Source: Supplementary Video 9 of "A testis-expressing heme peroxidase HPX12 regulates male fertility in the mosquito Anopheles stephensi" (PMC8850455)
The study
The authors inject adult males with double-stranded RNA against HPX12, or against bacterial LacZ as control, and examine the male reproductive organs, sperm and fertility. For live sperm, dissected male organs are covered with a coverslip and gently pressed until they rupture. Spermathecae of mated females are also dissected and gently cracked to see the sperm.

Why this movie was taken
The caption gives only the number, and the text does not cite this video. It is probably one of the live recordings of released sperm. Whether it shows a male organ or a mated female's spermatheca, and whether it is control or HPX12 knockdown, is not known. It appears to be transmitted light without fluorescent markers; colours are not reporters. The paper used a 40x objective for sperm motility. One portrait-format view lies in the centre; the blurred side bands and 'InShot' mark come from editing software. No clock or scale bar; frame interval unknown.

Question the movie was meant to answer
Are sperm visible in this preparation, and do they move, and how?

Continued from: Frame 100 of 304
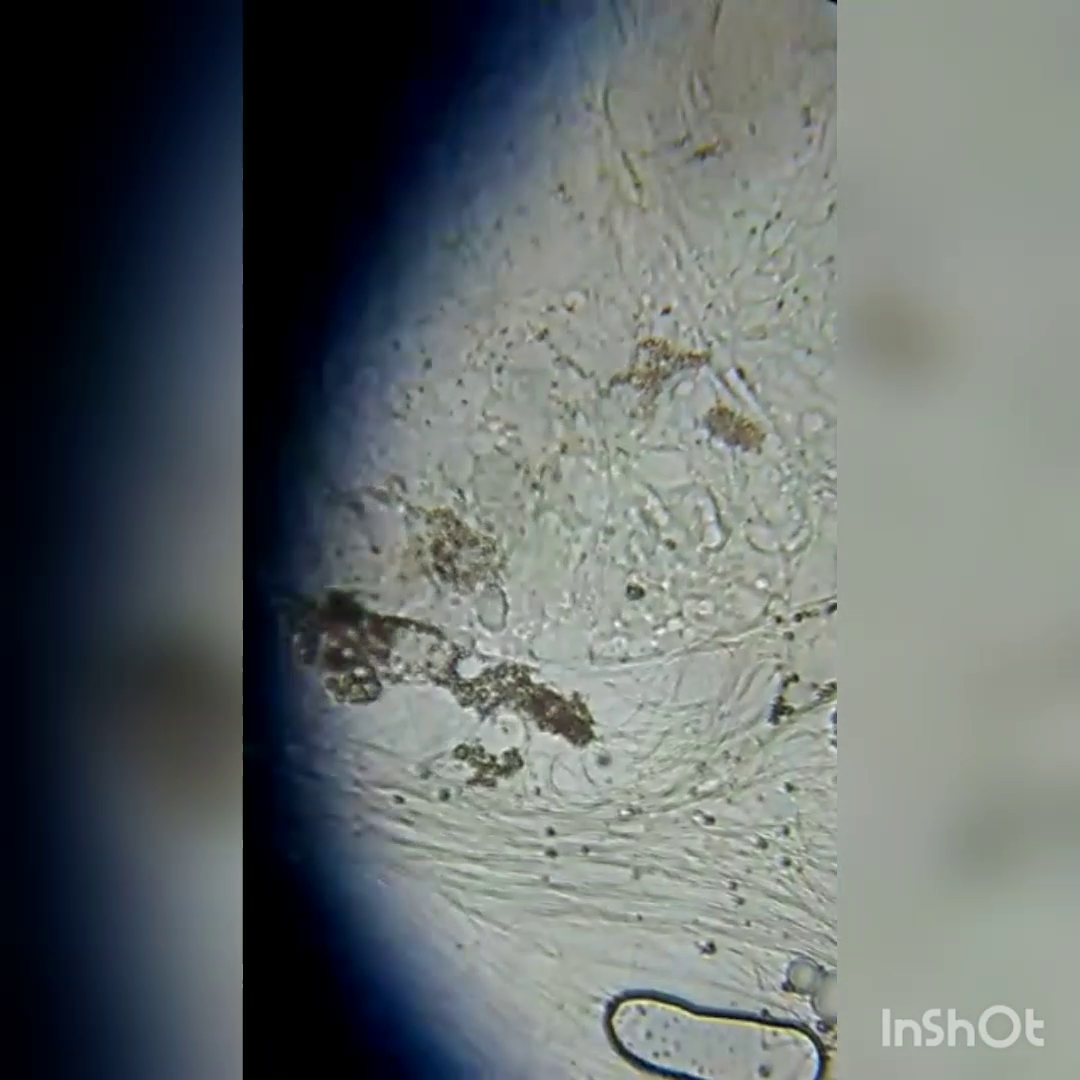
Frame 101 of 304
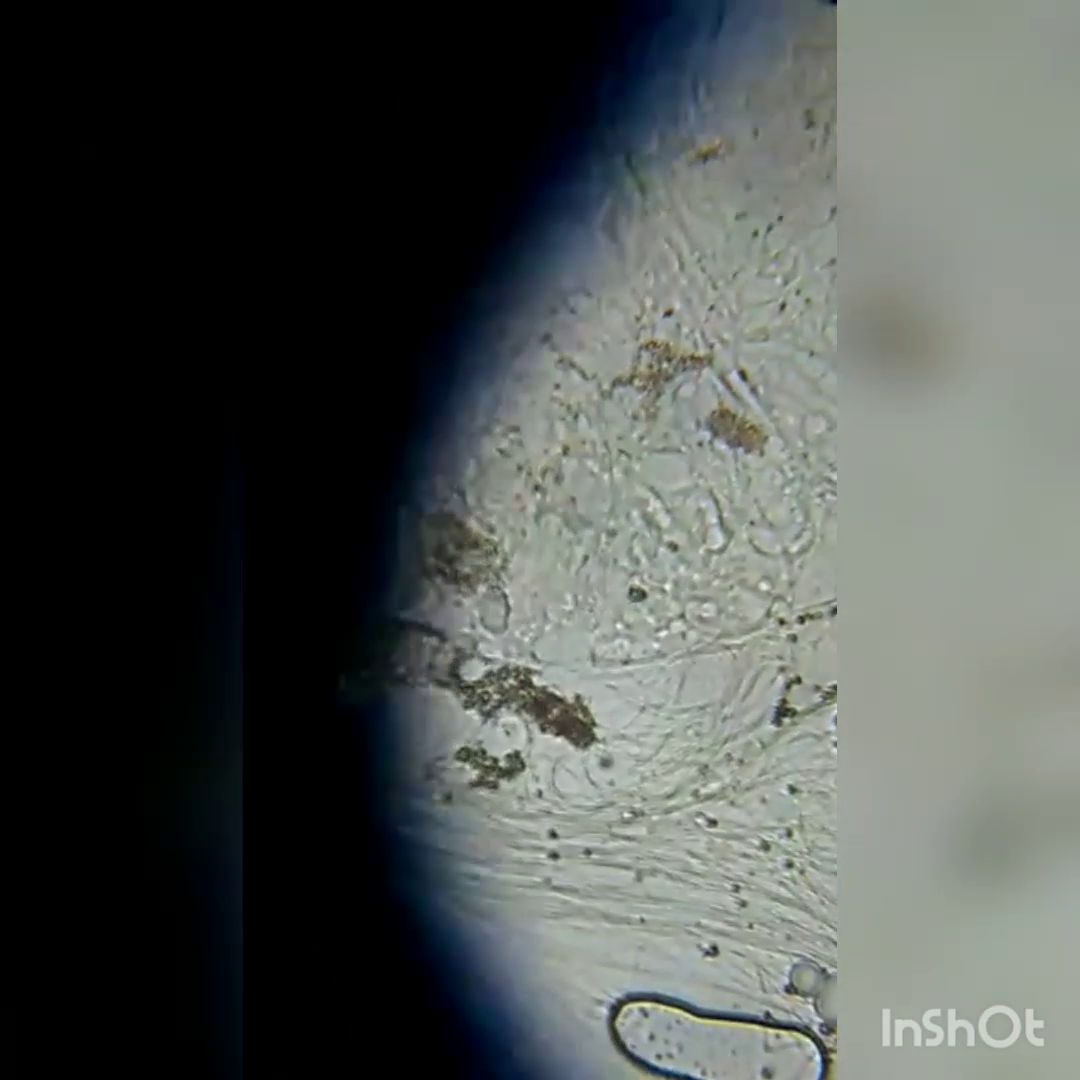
The probable sperm tails did not visibly beat or swim over this single frame step, but the best place to look was lost. The alignment shadow advanced again over the clumps and vesicle-rich material and hid most of the clear pocket below the longest clump, where threads have been bending. The granules at the pocket's still-lit inner end did not move measurably in one step.

The aligned bundle keeps its sweep, and the granules among the tails, the cell clumps and the motorless bubble share one very small shift, again pointing to slide or camera movement. The loosened threads at the longest clump's tip keep their curl.

The half-covered clumps have not broken down: their still-lit parts hold position, and the smeared texture at the shadow's edge is a compression effect. The step says nothing new about whether the sperm are affected by HPX12 loss.

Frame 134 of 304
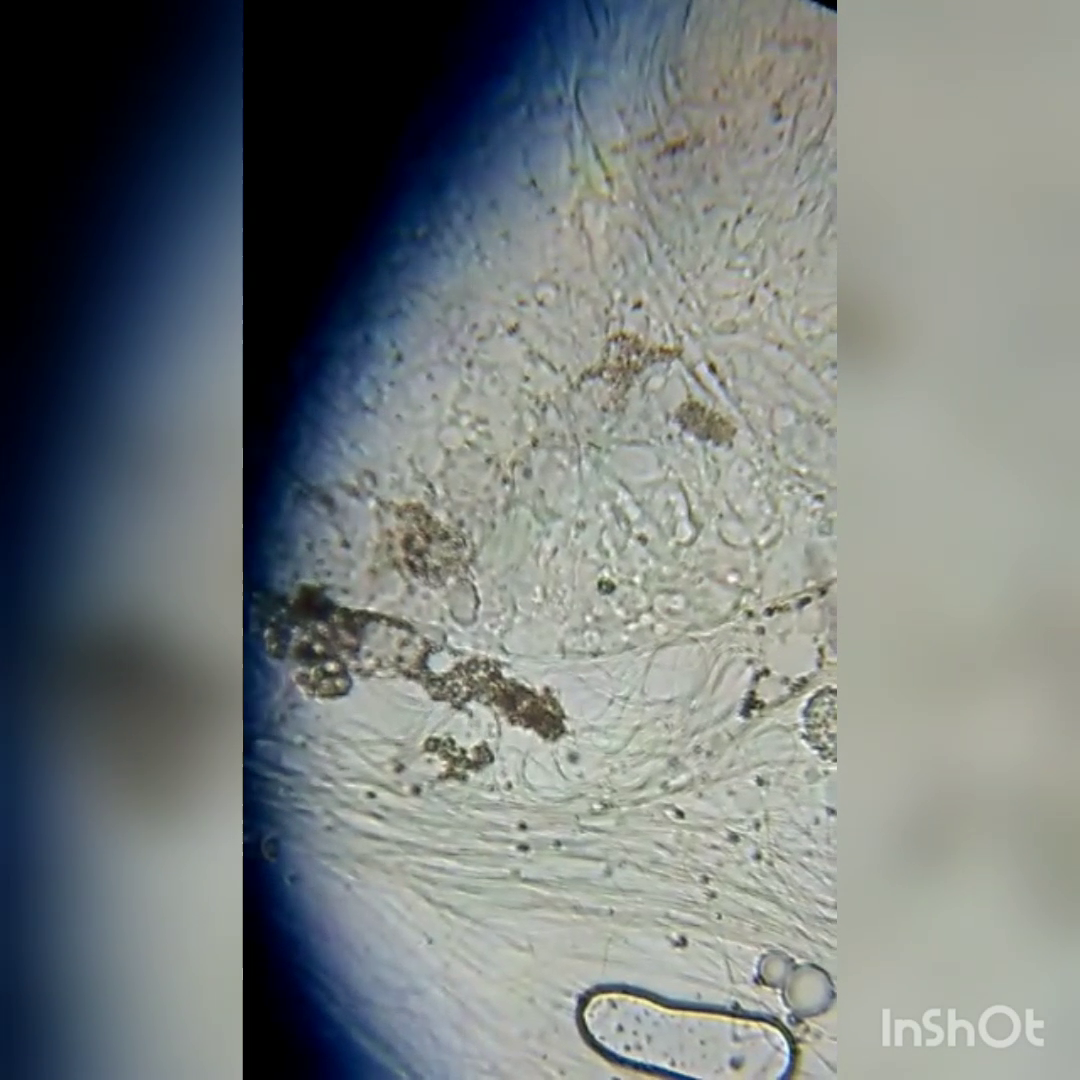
Threads in the clear pocket below the longest clump are bending actively, and this interval shows it well because the surround holds still. Filaments, clumps, granules and bubble all shifted together early on, then stayed almost fixed. As the shadow withdrew it uncovered a pocket in which a strong arc lay beside the small clump, then faded as nested arcs formed against the longest clump. One crest can be followed across much of the pocket toward the clump's tip in roughly 20 to 30 frames. Small granules there are pushed into new positions. Waves passing along dynein-driven tails explain this best.

Through the same stretch the parallel bundle kept its sweep, the curl at the longest clump's tip kept its shape, and granules among those tails did not move, so beating is confined to the pocket.

The longest clump proved to continue into a cluster of rounded, refractile bodies. These are probably lipid-filled fat-body cells or droplets from around the organ, though vacuolated germline or gland cells would look similar. The filaments run on beneath this cluster toward the rim. A granular oval body beside the tails was carried into view by the shared shift, and could be a detached cell or cell cluster.

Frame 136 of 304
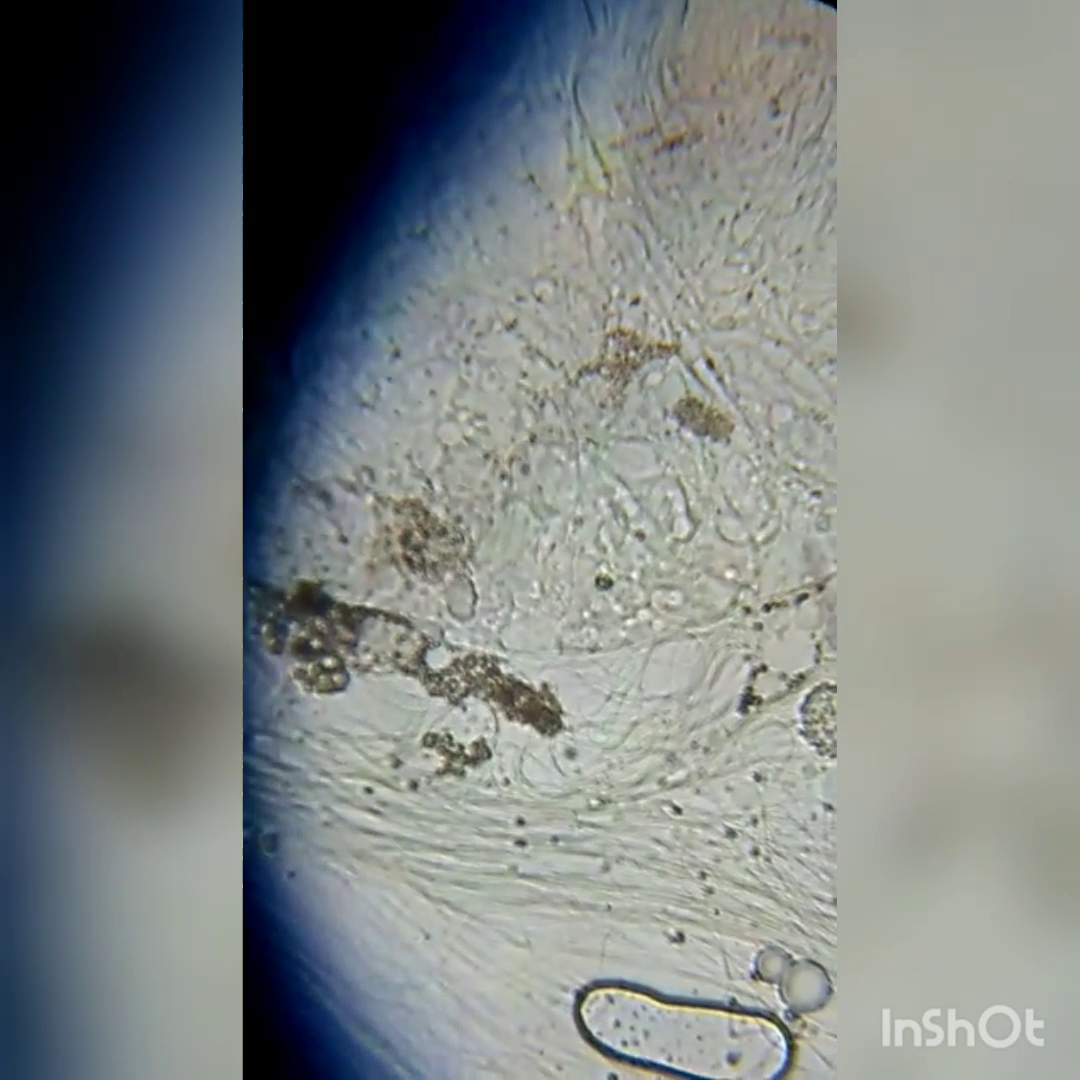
The probable sperm tails in the clear pocket below the longest clump shift slightly even over these two frame steps, while everything else moves as one. The nested arcs against the clump creep, and small granules at the pocket's inner end are nudged, in keeping with flagella still bending there. The parallel bundle, cell clumps, embedded granules, oval body and bubble made the same very small shift and kept their spacing, so the slide or camera moved, not the cells. The loosened threads below the longest clump's tip keep their curl.

The bubble or droplet holds small dark specks but no visible threads, although filaments lie just outside it. It probably fills the gap under the coverslip and excludes the tails, with the specks being fine droplets or debris on the glass. Because the specks move in step with it, this corner offers no sign of fluid flow, so a current through the whole preparation is unlikely to be what moves the pocket.

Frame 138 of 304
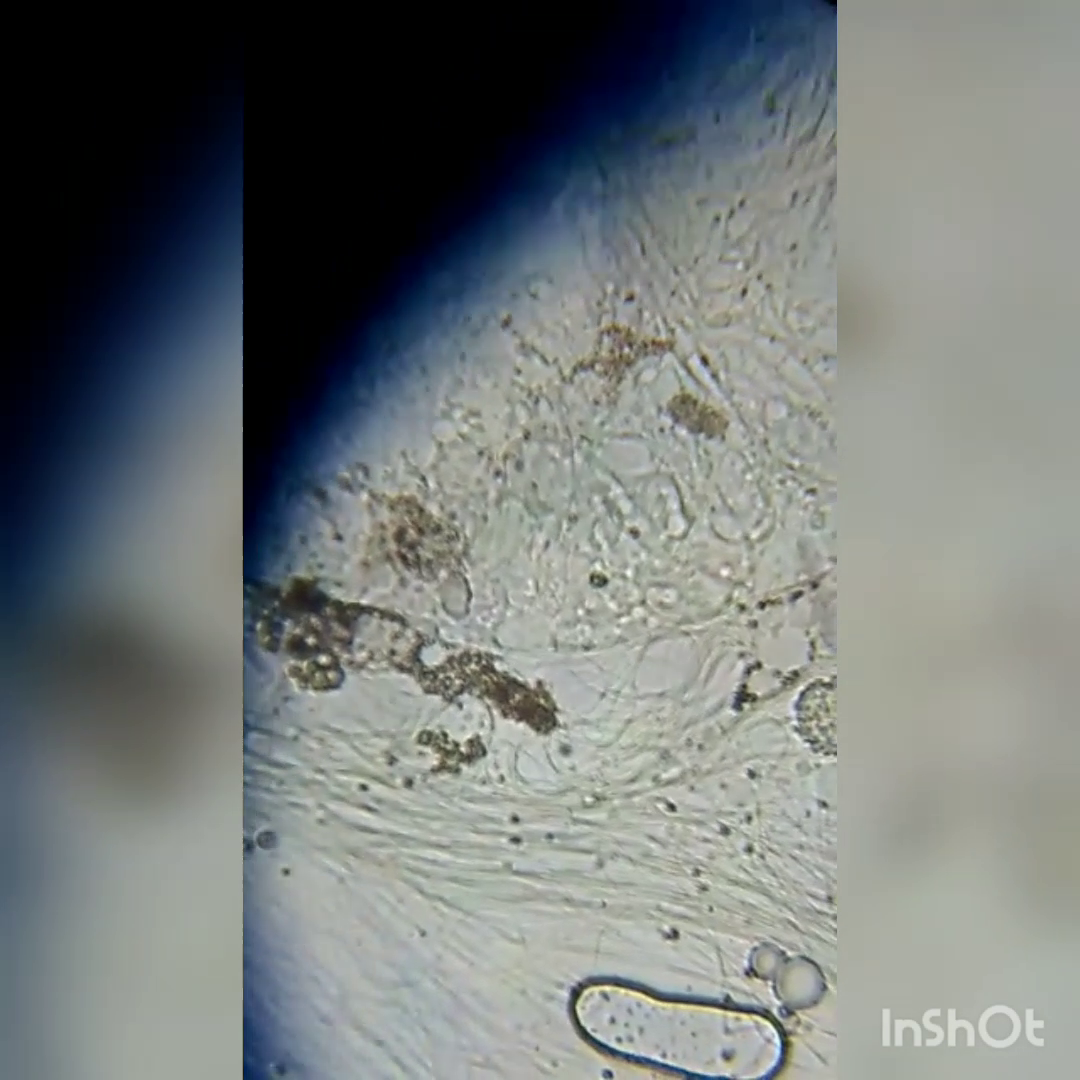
Only the threads in the clear pocket below the longest clump change over these two frame steps; their arcs creep a little further, as slowly bending flagella would. The parallel bundle, cell clumps, loose granules, oval body and motorless bubble all make nearly the same small shift and keep their spacing, so the slide or camera moved. The loosened threads at the longest clump's tip hold their curl, and nothing swims.

The alignment shadow swung across the field, hiding the tissue beyond the vesicle-rich material while uncovering the opposite rim, where the tail bundle and a small round droplet or cell lie undisturbed. The part now hidden held a second set of long filaments, beyond the vesicles and separate from the main bundle. These may be more flagella from another ruptured cyst or sperm mass, but muscle or connective fibres of the organ wall would look similar. Their disappearance is optical, and so brief a view cannot exclude slow beating among them.

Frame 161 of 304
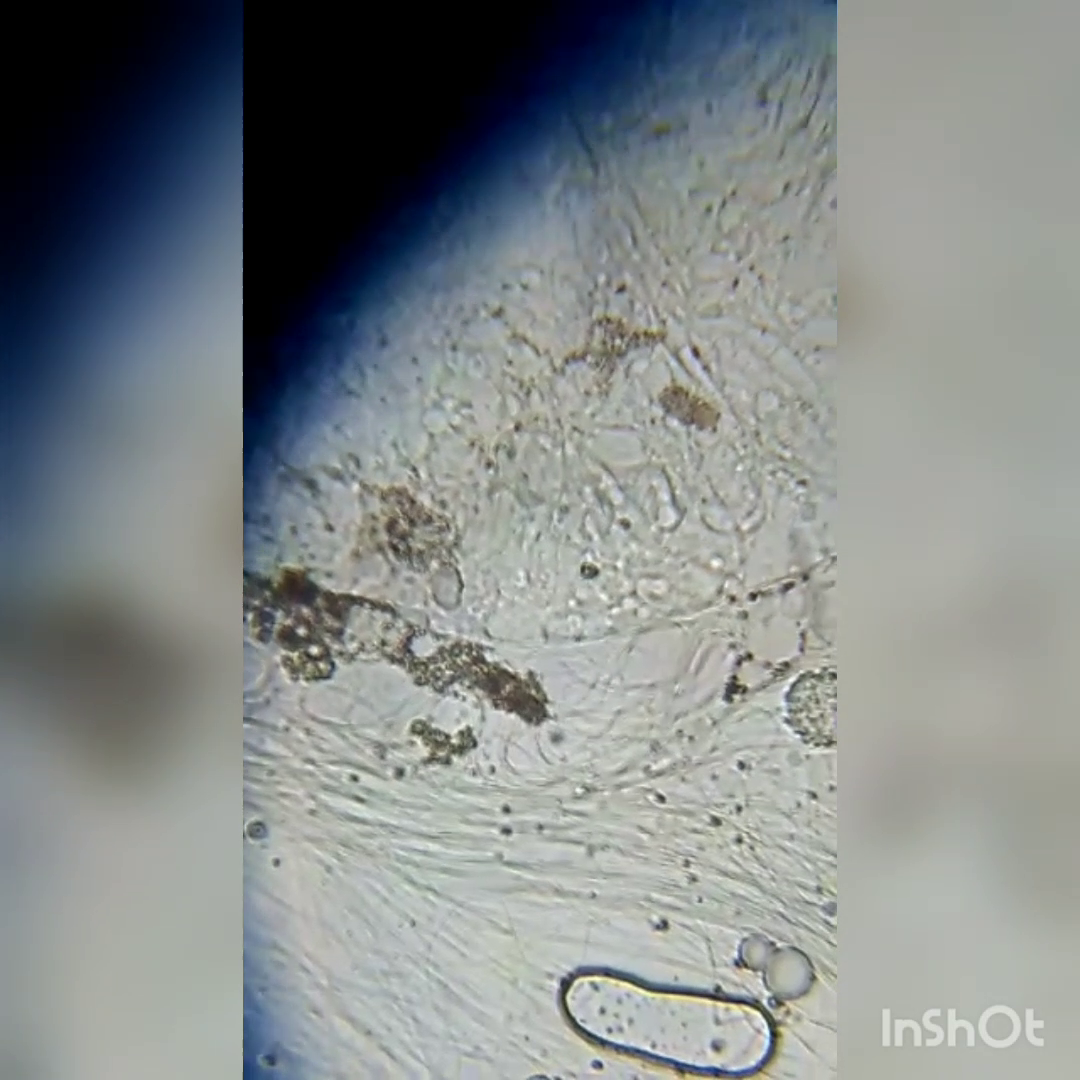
Threads in the clear pocket below the longest clump bend strongly again, while the parallel bundle and the loose tails beyond the clump's tip stay passive. Clumps, granules, oval body, round droplets and motorless bubble held nearly still for most of the interval, then shifted together near the end with their spacing kept, so the slide or camera moved.

Against that frame of reference, the pocket's nested arcs break up and are replaced by threads that cross and kink near its lower edge, and the loose granules at its inner end are rearranged. A movement this large in a still surround fits flagella bending under their own dynein, with the crush having left them room. The tails do not leave the pocket, so this is beating without net swimming.

The fine arcs below the longest clump's tip and the rounded loops beyond it stay where they were. They fade and return with a brief loss of sharpness near the end, which is an imaging effect, not bending.

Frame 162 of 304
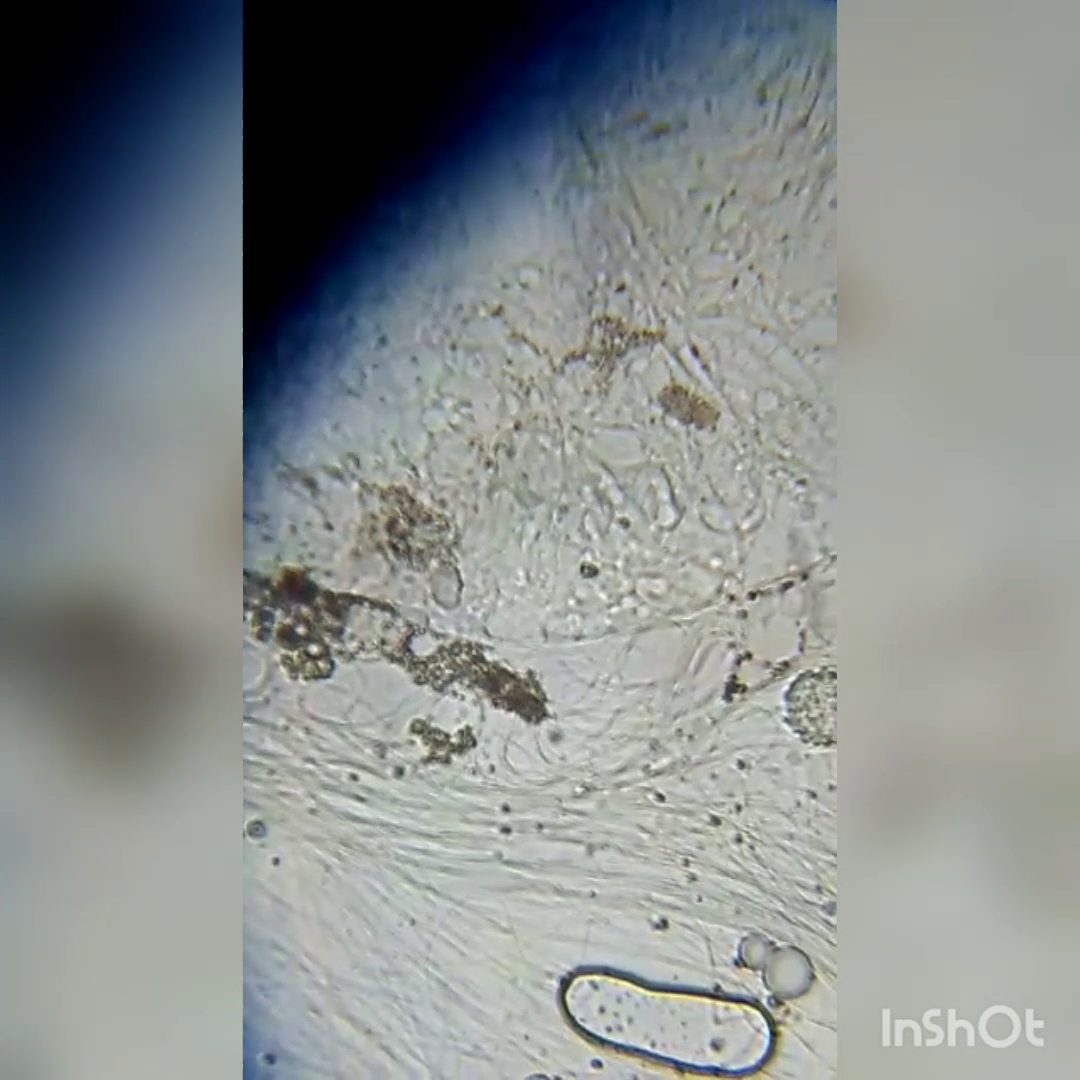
The probable sperm tails barely change over this single frame step. In the clear pocket below the longest clump, the crossing threads and loose granules move by no more than a trace, which is all a slow wave would do in one frame. The cell clumps, embedded granules, oval body and motorless bubble stay almost exactly in place, and the parallel bundle keeps its sweep against them. The thin threads below the longest clump's tip keep their arrangement.

The main change is optical: the alignment shadow drew back slightly from the vesicle-rich side, uncovering more scattered granules and short streaks that look like spilled cell contents or tissue fragments. Nothing was released or moved there. One step adds nothing about how vigorously the pocket's tails beat.

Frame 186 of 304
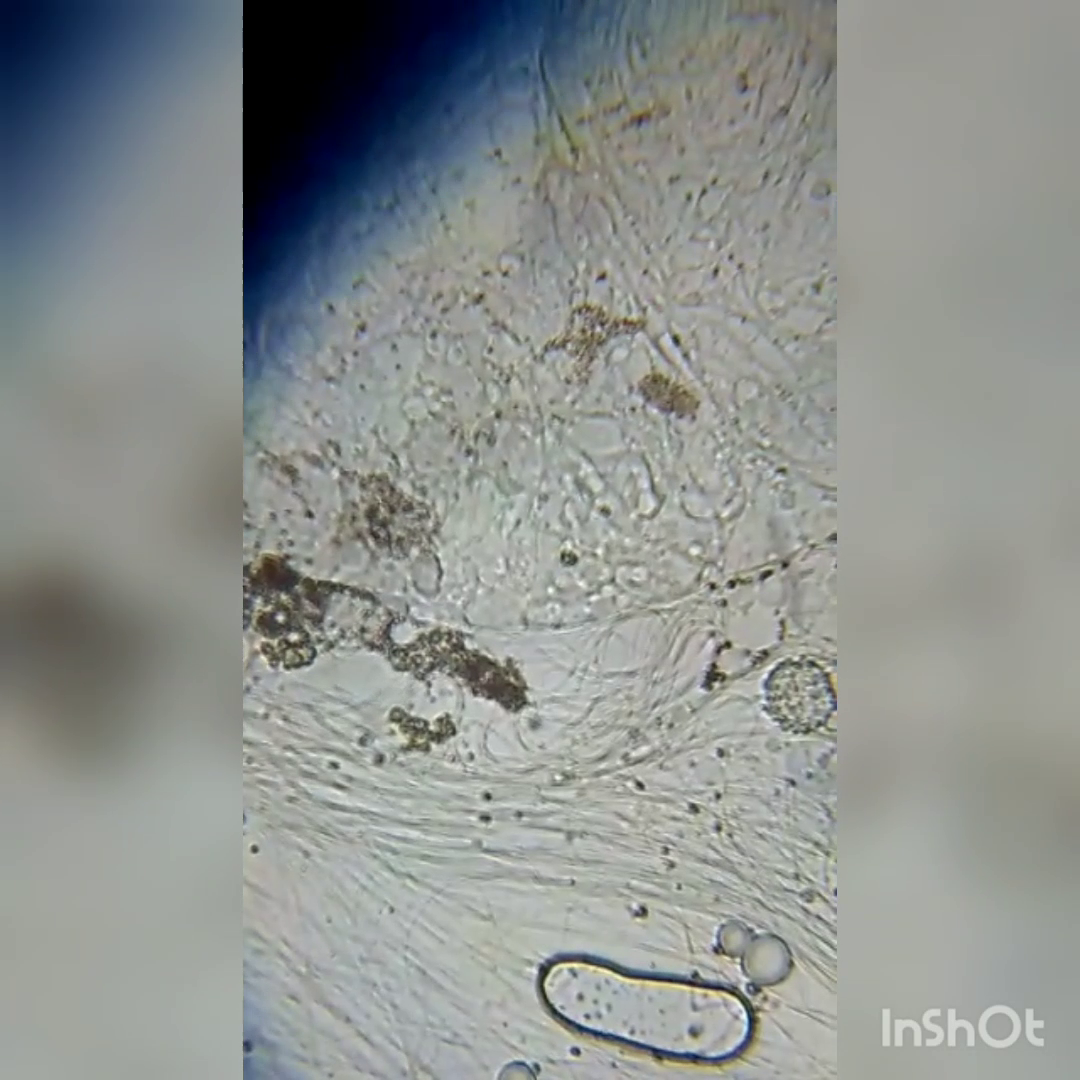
Threads in the clear pocket below the longest clump keep bending and now move cell debris. Crests sweep from the clump down toward the bundle and along toward the clump's tip. A small group of dark granules that sat against the clump shifts down into the pocket, changing its own arrangement as it goes. Flagella pushing fluid or striking the granules would do this; Brownian drift could add to it but would not give threads a preferred direction of sweep.

The parallel bundle, cell clumps, embedded granules and motorless bubble drift together by nearly the same small amount, mostly in the first two-thirds of the interval, then almost stop with their spacing kept, as in slide or camera movement. The thin threads below the longest clump's tip hold their form.

The second set of filaments beyond the vesicles is back in view as the alignment shadow withdraws. Its long strands still gather and splay, which would suit another loosened bundle of flagella, although wall fibres are not excluded.

The granular body beside the main tails is nearly round, not oval; it had been cropped. Its coarse, even granules and sharp outline suggest an intact rounded cell or a cluster, perhaps a germ-cell cyst or a fat-body cell, that survived the crush.

